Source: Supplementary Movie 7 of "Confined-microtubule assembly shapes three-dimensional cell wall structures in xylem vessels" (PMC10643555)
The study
The authors ask how the plant microtubule-associated proteins MAP70-5 and MAP70-1 act during formation of cell wall pits in Arabidopsis xylem. Besides work in plants, they test what purified MAP70-5 does to microtubules in vitro.

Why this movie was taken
It is the control, without MAP70-5, for a gliding assay. There are no cells. Stabilised microtubules of porcine brain tubulin, part of it labelled with ATTO565 (white on black), lie on glass coated with the motor protein kinesin-1 (human, GFP-tagged), which moves microtubules along the surface when ATP is supplied. Short microtubules at low concentration were used to reduce interactions between them. The companion movie has MAP70-5 added. Single panel, one channel, TIRF microscopy at 25 °C. One image every 5 s, 65 frames, so about 5 min; no clock is printed. Scale bar 20 µm. The paper does not say what the bright round spots are.

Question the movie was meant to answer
How do sparse microtubules move on kinesin, and what are their shapes and paths, when MAP70-5 is absent?

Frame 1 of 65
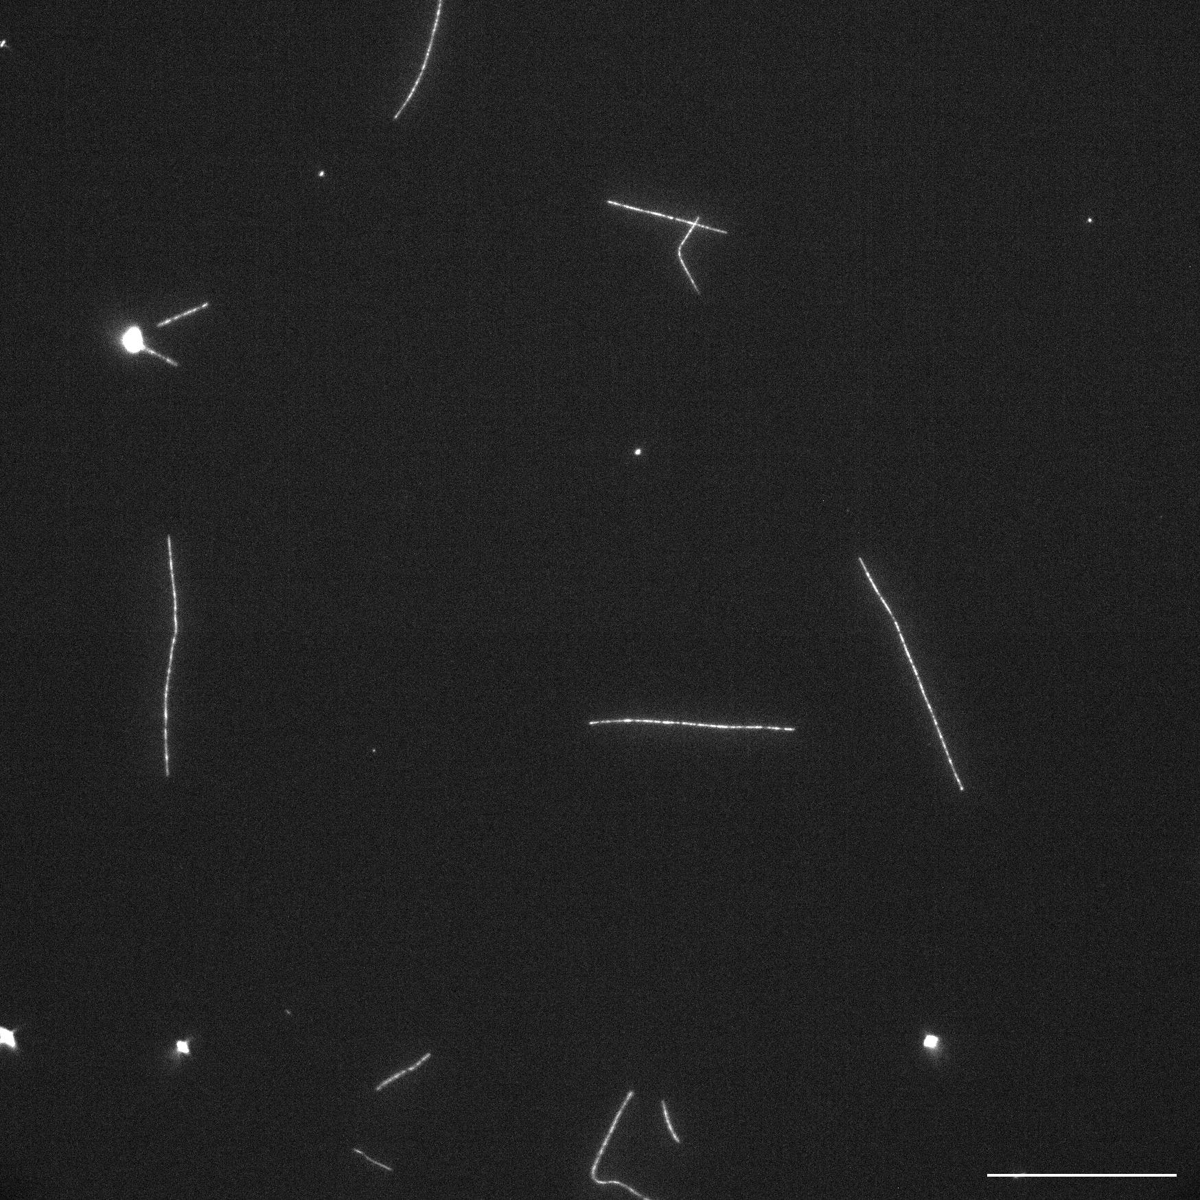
Surface-bound kinesin-1 holds stabilised brain microtubules flat against the glass. Normally each motor uses ATP to step toward a microtubule's plus end, and because the motor is anchored, the filament is pushed the other way, minus end leading. The free leading tip fluctuates until it meets the next motor, so it sets the path and the rest of the filament follows. A microtubule's stiffness limits how far that tip wanders. The experiment will record speed, shape and path without MAP70-5, the baseline for judging whether that protein changes microtubule mechanics or motor-driven movement.

At the start, about a dozen microtubules lie well apart, from roughly 4 to 25 µm long, so most should glide without meeting another. Their speckled look fits lattices built from mixed labelled and unlabelled tubulin. Most are straight or gently curved, as expected of stiff polymers, but one is sharply hooked and another is kinked where it meets a neighbour. Motors, or possibly stuck points, must be holding those bends, since a free microtubule would spring straight. The bright spots may be tubulin aggregates; two short microtubules lie beside the largest. One frame cannot show movement or polarity, so whether all these filaments are gliding remains open.

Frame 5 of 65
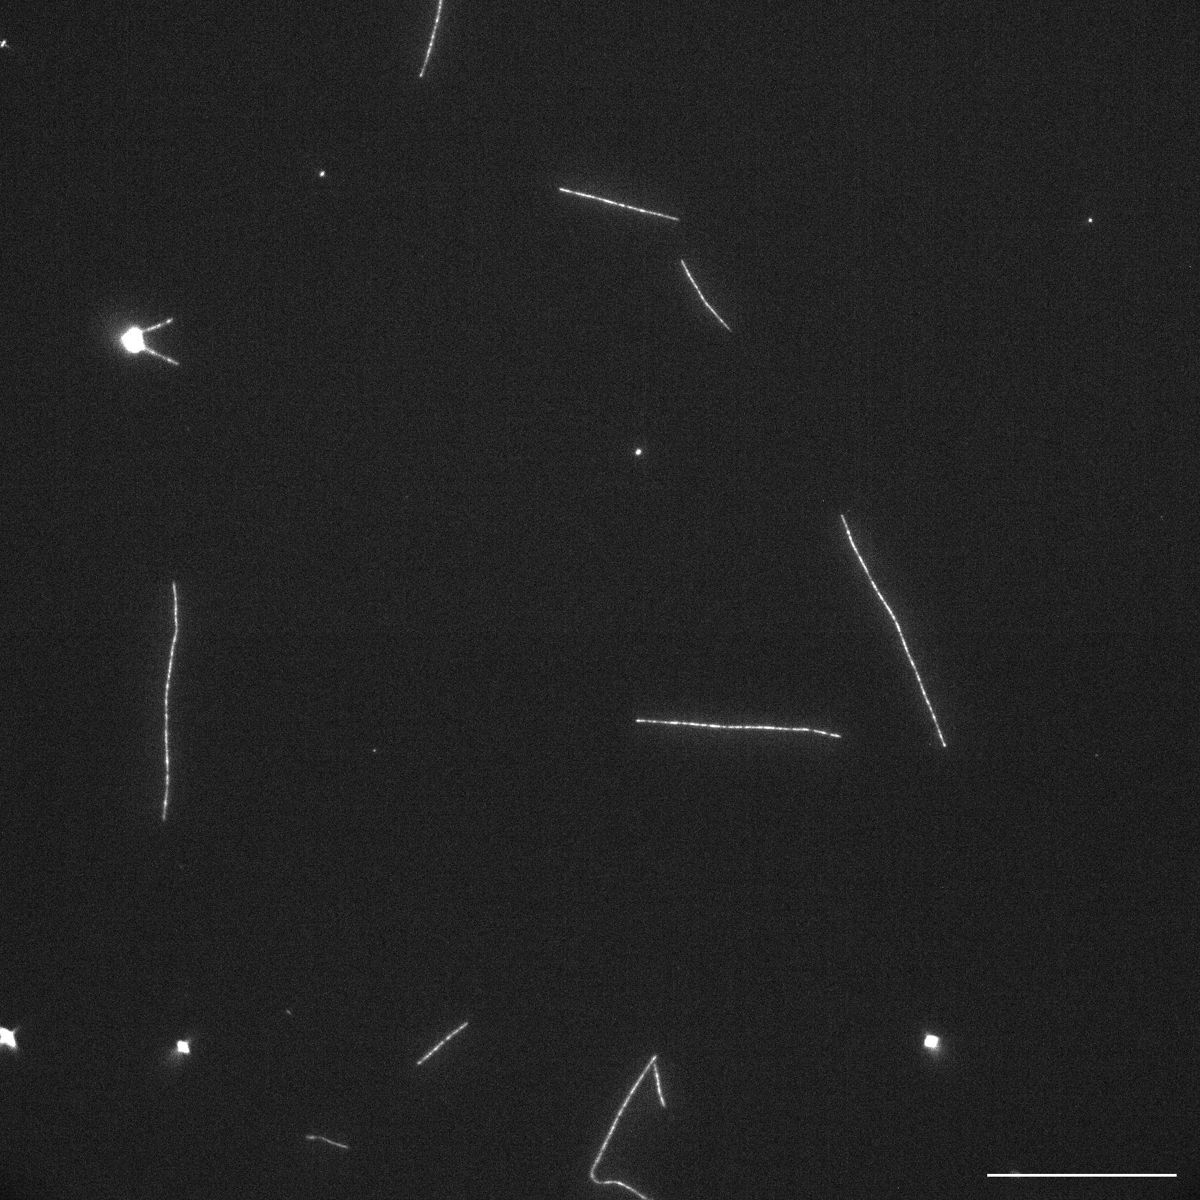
Kinesin-1 is now driving nearly all the microtubules. They keep their lengths and head in different directions, as expected if each follows its own polarity; fluid flow would carry them all one way. Leading ends are presumably minus ends. Filaments barely move in the first 5 s, then speed up together to about 0.35 µm/s. The companion movie with MAP70-5 opens with the same near-zero first step and shortened second step, so uneven early frame timing is more likely than ATP still reaching the motors in this chamber.

Bends stay put on the glass while filaments thread through them. The kinked microtubule pulls its tail through its old bend as its front makes a shallower turn, then straightens behind. The hook and the slight bends in two long microtubules likewise hold their places. This favours motors over stuck points: the shaft keeps sliding along the route set by its tip.

One short microtubule runs into the large bright spot, where glare probably hides its front, so its apparent shortening need not be depolymerisation. Its neighbour stays put, probably stuck to the spot.

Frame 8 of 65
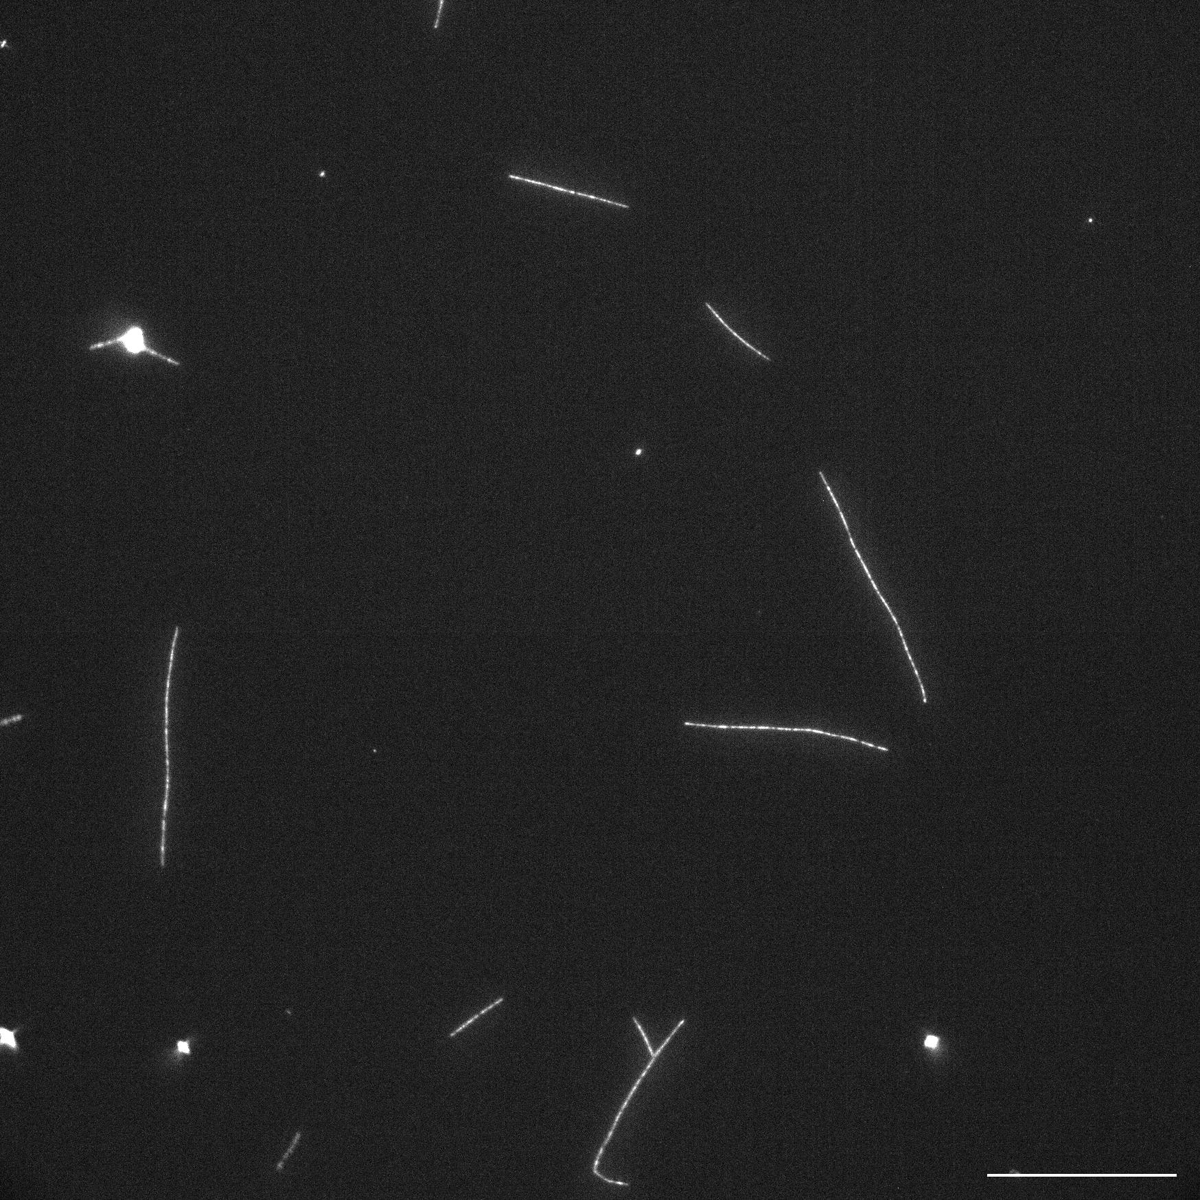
Kinesin-1 now carries the microtubules at a steady pace of about 0.35 µm/s, similar for filaments of about 5 µm and 25 µm. Speed independent of length suggests that motor stepping, not drag, sets the rate. Bends in the long filaments still hold their places on the glass.

Where two microtubules met in a sharp apex, the short one crosses the longer. Neither slows, and the short one veers only slightly, so they show no sign of sticking or bundling.

One faint, short microtubule turns by roughly 75° within 15 s, then straightens. Thermal wandering of so stiff a tip rarely gives such a tight turn; its front probably snagged briefly while motors behind kept pushing, though sparse motor attachment or a lattice defect could contribute.

At the large bright spot, the moving microtubule emerges on the far side, supporting glare over depolymerisation. Its neighbour remains stationary.

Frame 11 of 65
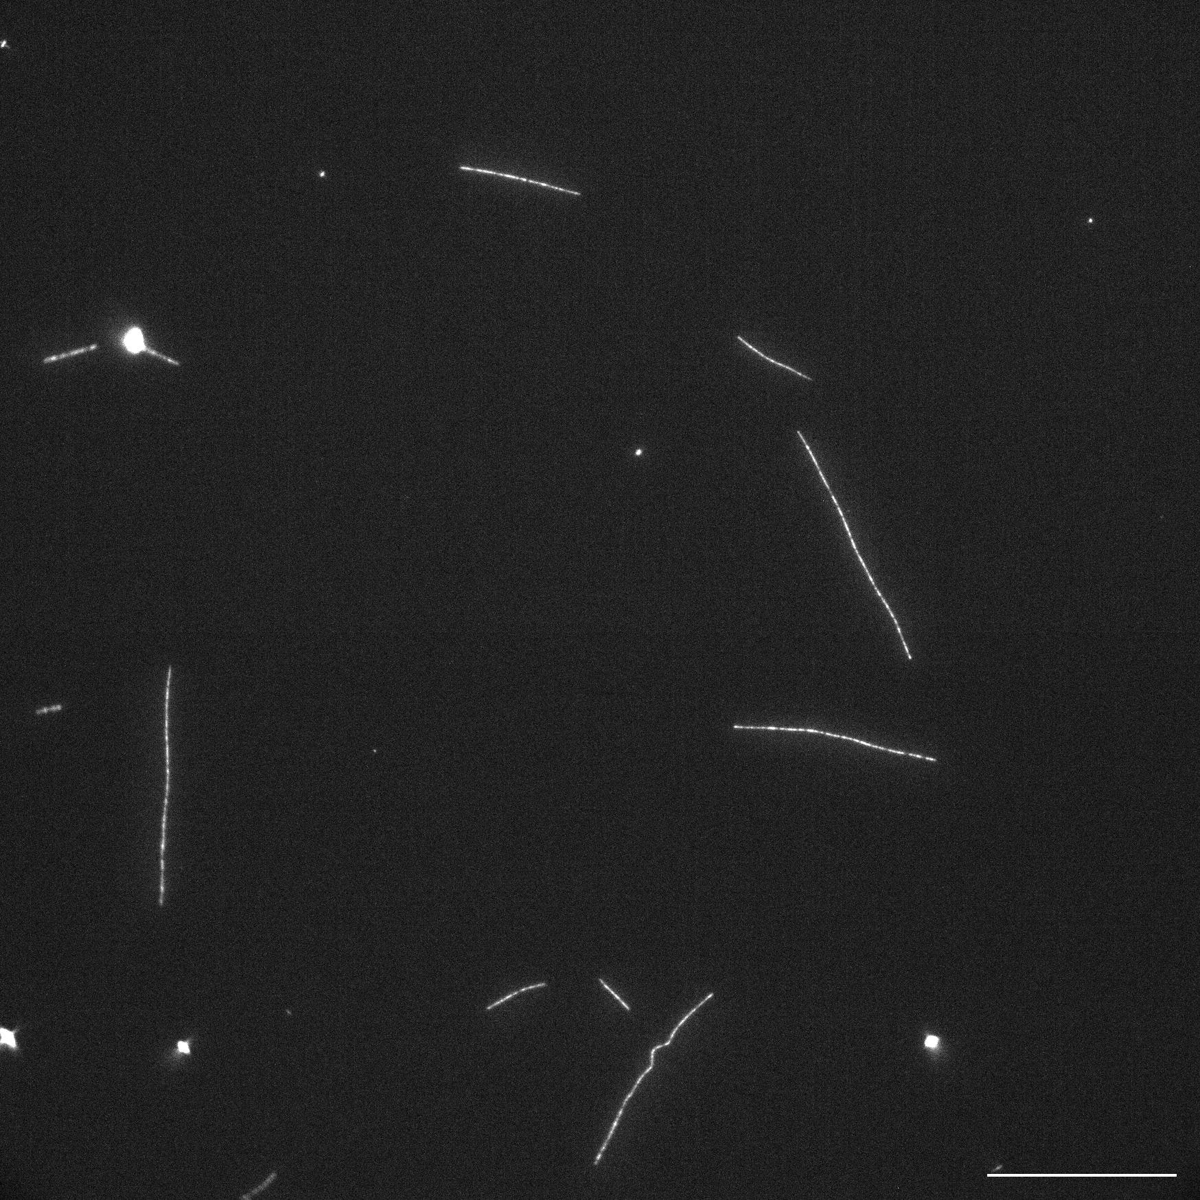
A short microtubule near the hooked filament, brighter than the faint one that turned sharply earlier, gives direct evidence of tip-guided steering. For two images its leading end smears into a dim fan while the shaft stays sharp, then it sharpens again, turned by about 20–25°. The free tip was probably swinging thermally and partly leaving the TIRF layer until another kinesin caught it on a new heading; the shaft now follows.

The crossing left a mark. As the short crosser's tail cleared the longer microtubule, a small kink appeared there, displaced about 0.7 µm in the crosser's direction of travel. I wrote that they showed no sign of sticking; a brief mechanical catch now seems likely, though no bundle formed. Motors probably hold the kink in place as the filament passes. Its old hook has vanished as the tail threaded through, arguing against permanent pinning.

Speeds span roughly 0.28–0.35 µm/s. The microtubule leaving the large spot emerges intact, ruling out depolymerisation; its neighbour remains stationary.

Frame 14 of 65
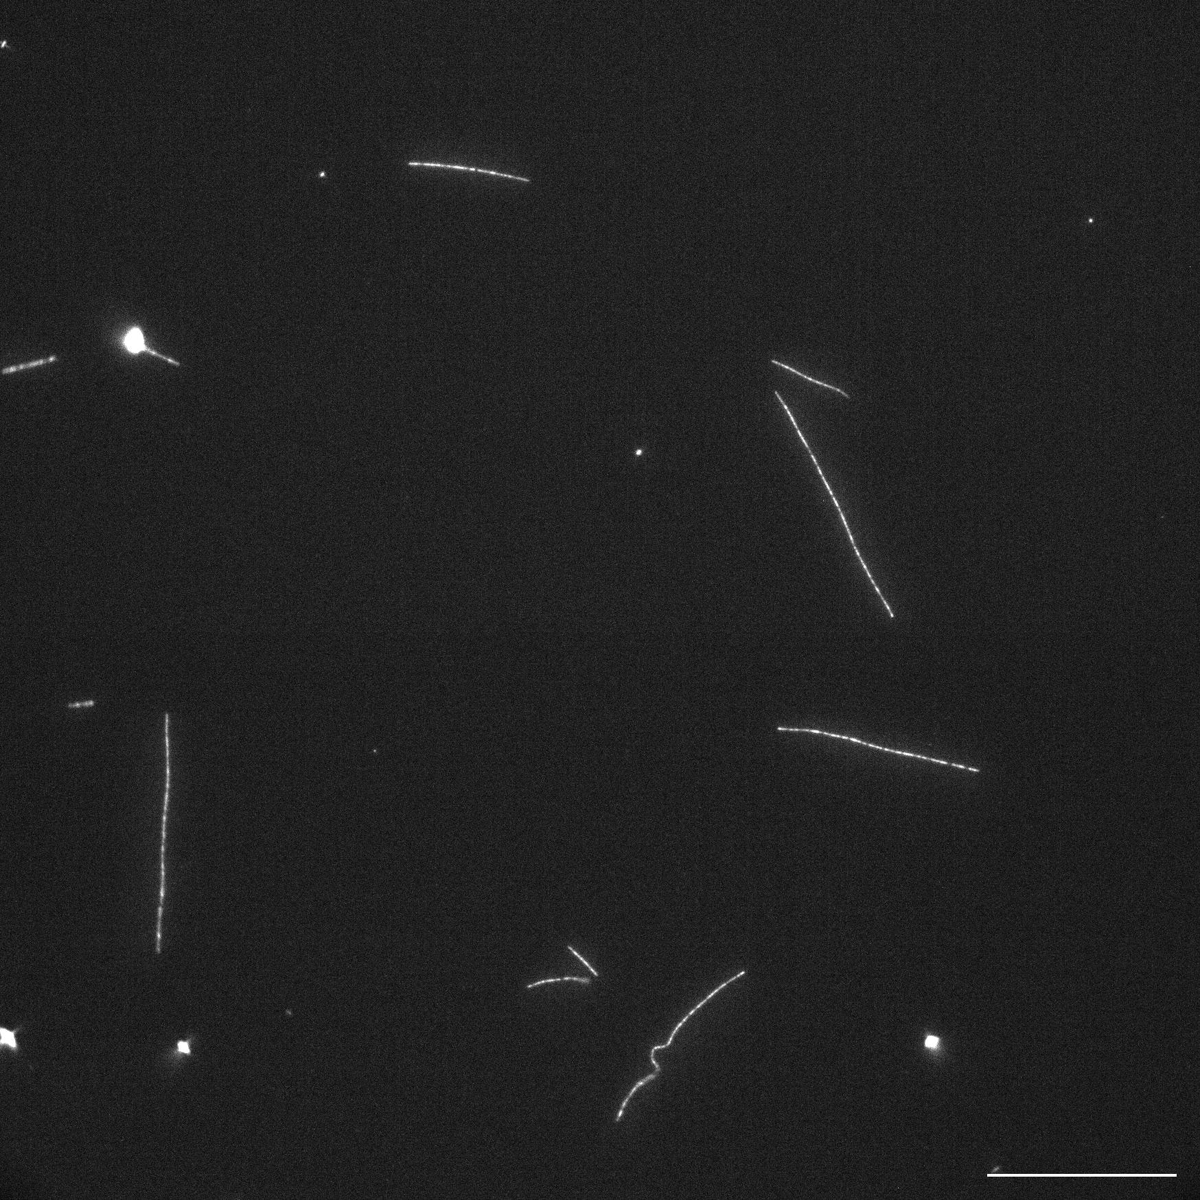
Kinesin-1 is now buckling the microtubule kinked after the crossing. Its tail advances at about 0.33 µm/s but its leading tip at only 0.28 µm/s, and the kink swells into a tight S that takes up the slack, roughly 1 µm. This corrects my view that motors simply hold the kink in place. Rear motors are probably driving the shaft against local resistance, such as a snag, a damaged lattice or poorly stepping motors. It cannot be a full block, since the front segment lengthens as the filament threads through. Loops like this can therefore begin without MAP70-5.

Nearby, the short microtubule with the swinging tip curves steadily as that tip stays smeared for three images. It is probably swinging free for longer than before. It ends just short of the departing crosser's tail, with no visible contact.

The shortest fragment, about 2.7 µm, moves at only 0.23 µm/s against roughly 0.30–0.37 for most others, perhaps because few motors engage it, so length-independence may fail for very short filaments.

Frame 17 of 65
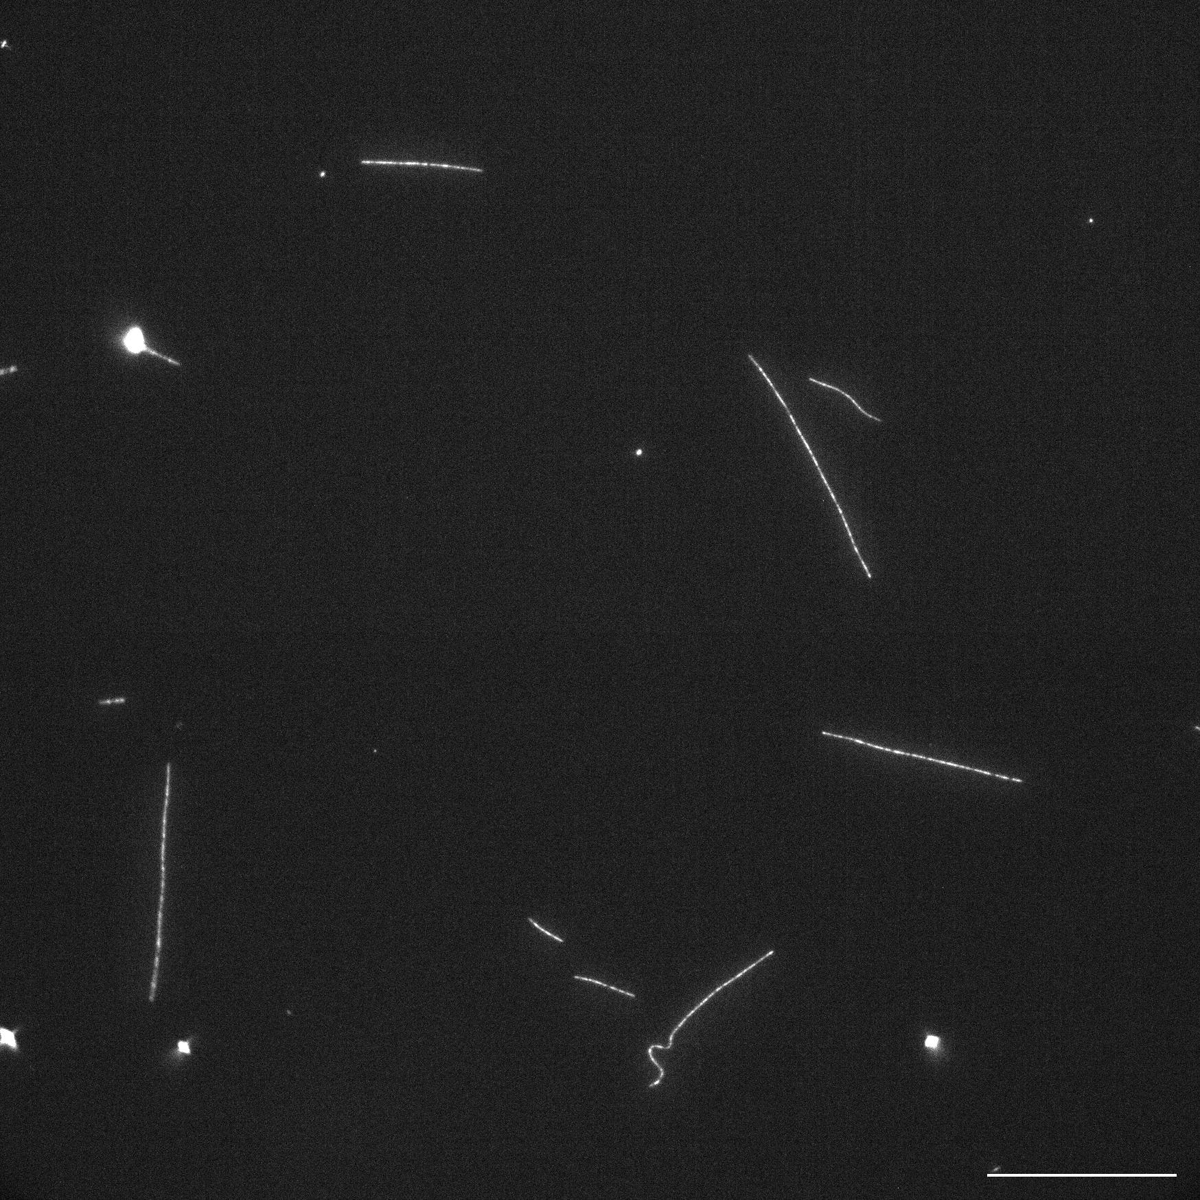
Kinesin-1 is still compressing the buckled microtubule. Its rear is driven at about 0.35 µm/s, near its neighbours' pace, while its front makes only about 0.24, so roughly another 1.5 µm of slack widens the S. The upper corner stays put as the front segment lengthens, placing the resistance most likely near that corner: rear motors push against it, while front motors pull filament through. Poorly stepping front motors could also contribute. Bends this tight probably need only a few kinesins' combined force, and no break is visible. Its tail now lies just behind the S, leaving few rear motors to maintain compression.

The tip-swinging short microtubule sharpens at its front and turns downward, and the shaft straightens behind it, as expected after motor recapture. Near the longest microtubule, another short filament bends and bends back without touching it, so steering needs no collision.

The shortest fragment remains slow at about 0.22 µm/s, making a momentary pause unlikely.

